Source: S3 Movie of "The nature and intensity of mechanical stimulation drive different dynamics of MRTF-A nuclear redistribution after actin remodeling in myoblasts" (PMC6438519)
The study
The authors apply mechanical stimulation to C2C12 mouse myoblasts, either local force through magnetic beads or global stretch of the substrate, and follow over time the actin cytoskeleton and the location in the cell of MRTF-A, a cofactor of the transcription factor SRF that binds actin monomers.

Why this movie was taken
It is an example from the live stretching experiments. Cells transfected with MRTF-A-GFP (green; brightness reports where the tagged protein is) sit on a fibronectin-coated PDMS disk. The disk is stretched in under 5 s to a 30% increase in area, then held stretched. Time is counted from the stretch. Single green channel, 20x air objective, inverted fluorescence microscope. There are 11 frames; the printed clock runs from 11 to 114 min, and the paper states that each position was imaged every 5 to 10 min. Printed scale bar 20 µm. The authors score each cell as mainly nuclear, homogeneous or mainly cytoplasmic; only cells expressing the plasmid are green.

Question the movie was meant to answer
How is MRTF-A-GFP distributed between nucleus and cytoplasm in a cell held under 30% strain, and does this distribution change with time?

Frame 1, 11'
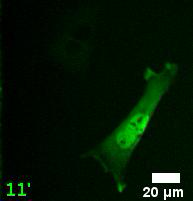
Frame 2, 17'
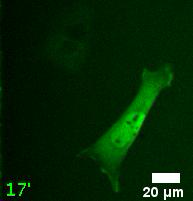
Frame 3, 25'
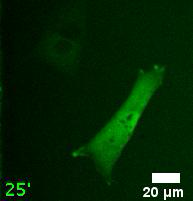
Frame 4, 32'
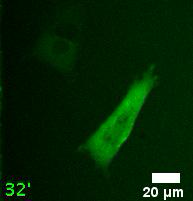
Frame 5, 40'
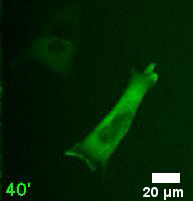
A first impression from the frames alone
MRTF-A-GFP leaves the nucleus slowly and later returns without any new mechanical input. Seen: MRTF-A-GFP is mainly nuclear at 11', near even at 25', depleted from the nucleus at 40' to 75', even again at 96' and weakly nuclear at 110' to 114', with strain reported as constant. The dark inclusions, probably nucleoli, reappear in the same arrangement on return, so the same nucleus refills. Established: MRTF-A shuttles and its location follows G-actin binding, so a fading stretch response could explain the exit. Inference: the return needs a second cause, such as slow actin feedback, renewed spreading, or spontaneous cycling that has nothing to do with stretch. The exit also runs over about half an hour, so it probably tracks a gradual change in cell state rather than the limit of nuclear transport.

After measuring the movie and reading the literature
Stretched cell empties, then refills, its nucleus
In one muscle precursor cell held stretched for two hours, a gene-switching protein slowly leaves the nucleus and later comes back; the source paper already counts such reversals across many cells, and what causes this one was not tested.

The cause of the return could not be tested: this movie has no actin channel, no unstretched cell and only one switching cell. What is seen is firm but narrow.

MRTF-A, a cofactor of the transcription factor SRF, is kept out of the nucleus by actin monomers. In 1 of 1 bright myoblast held at 30% strain, the nuclear/cytoplasmic ratio falls from 2.78 at 11' to 0.49 at 40', stays at 0.42-0.51 until 75', and rises to 1.13 at 96' and 1.55 at 114' (a first mask agrees). The depleted intervals overlap neither nuclear phase; the return only reaches the 25' level. Three dark inclusions share one displacement within about 2 pixels, so the same nucleus refills. Focus, saturation and rising expression do not explain it. Two weaker measures failed: unmasked cytoplasm discs gave wide intervals at 40-56', and texture correlation did not discriminate.

Counts limit the claim. The visible neighbour, equally stretched, stays cytoplasmic (0 of 1, by eye). The same nuclear-cytoplasmic-nuclear order appears in 0 of 3 other MRTF-A movies; 1 of 3, S4, shows a reversal in the opposite order, 0.66 to 2.58 to 0.52, with added actin and 10% strain.

The source paper already covers the phenomenon. It cites S3 as typical, describes 30% strain as an equilibrium of expulsion and accumulation, and ties 'nuclear expulsion and re-accumulation' to F/G-actin falling by 20 min and recovering by 45 min. It also states that such transitions take over 20 min. Fig 3G plots cells with three or more changes, about 7% at 30% strain and 2% in controls by my reading; this cell has four.

The reader's interpretation is partly supported. Actin feedback is the best candidate (0.6), and the exit falls when the paper finds most expulsions. Against it, the return lags population actin recovery by at least 30 min, and the mean nuclear fraction barely moves (Figs 3D, 4C). Whether stretch causes the return is open (0.4): two or more changes are enriched by strain (p=0.002), but three or more are not significantly so (p=0.10, approximate counts). That exit follows cell state rather than transport capacity is untested.

S7 Fig, fixed cells behind Fig 4A, was not opened because calls ran out. The nearest paper after the source is PMC7486942, where YAP leaves and re-enters nuclei over 0.5-2 h. What remains new is one cell's trace and its late return. I score it low.

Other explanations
1. Spontaneous cycling (about 0.4 for the return). FOR: unstretched cells switch too, about 2% three or more times (Fig 3G, read by eye); the neighbour is unsynchronised; YAP fluctuates spontaneously over 0.5-2 h. AGAINST: text gives two transitions in 24% (30% strain) v 6% (control). My Fisher tests on approximate counts: >=2 changes 18/101 v 7/143, p=0.002; >=3 changes 7/101 v 3/143, p=0.10, so the class that must contain reversals is not significantly enriched.
2. Spreading or ruffling drives the return (about 0.2, compatible with actin feedback). FOR: the upper end broadens as the nucleus refills, 96-114'. AGAINST: ruffles also strong at 67-75' while depleted. Not tested.
3. MRTF-A-GFP excess over G-actin (under 0.05). AGAINST: total signal falls during the return; the neighbour brightens about sixfold from 17' to 114' and stays cytoplasmic.
4. Focus, bleaching, changed plane (under 0.03). AGAINST: sharp edges, both compartments visible, matching inclusions.
5. Phototoxicity: not excluded; the paper invokes it for SiR-actin controls.

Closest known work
Nearest: PMC6438519 (source, opened): same phenomenon, counted and explained for populations. Left as new: only one cell's N/C curve and its late return.
PMC7486942 (opened, passages): YAP spontaneous fluctuations and 'localization-resets', exit then re-entry in 0.5-2 h; different protein and cells, no sustained stretch.
PMC4346610 (opened, passages): MRTF-A enters fibroblast nuclei over 2 h of cyclic stretch and leaves when stretching stops; needs a change of input.
PMC4963197 (opened, passages): serum-induced MRTF-A nuclear retention 6-8 h; chemical input.
PMC10953556 (opened, passages): biphasic YAP import then export under constant flow over 24 h; different protein.
Searches (titles and abstracts only) returned no paper devoted to single-cell MRTF-A reversal under static stretch.

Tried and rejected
Defocus, bleaching, saturation and nucleus misidentification (rejected). Rising expression as cause of return (rejected). Texture correlation: did not discriminate, dropped. Unmasked cytoplasm discs: partly off-cell, dropped. Automatic neighbour N/C: failed after 67', neighbour judged by eye. Corrected from my earlier draft: start and return intervals do overlap at 25' and 110-114'; the neighbour's rise is about sixfold from 17' (the eightfold figure used the differently scaled first frame).

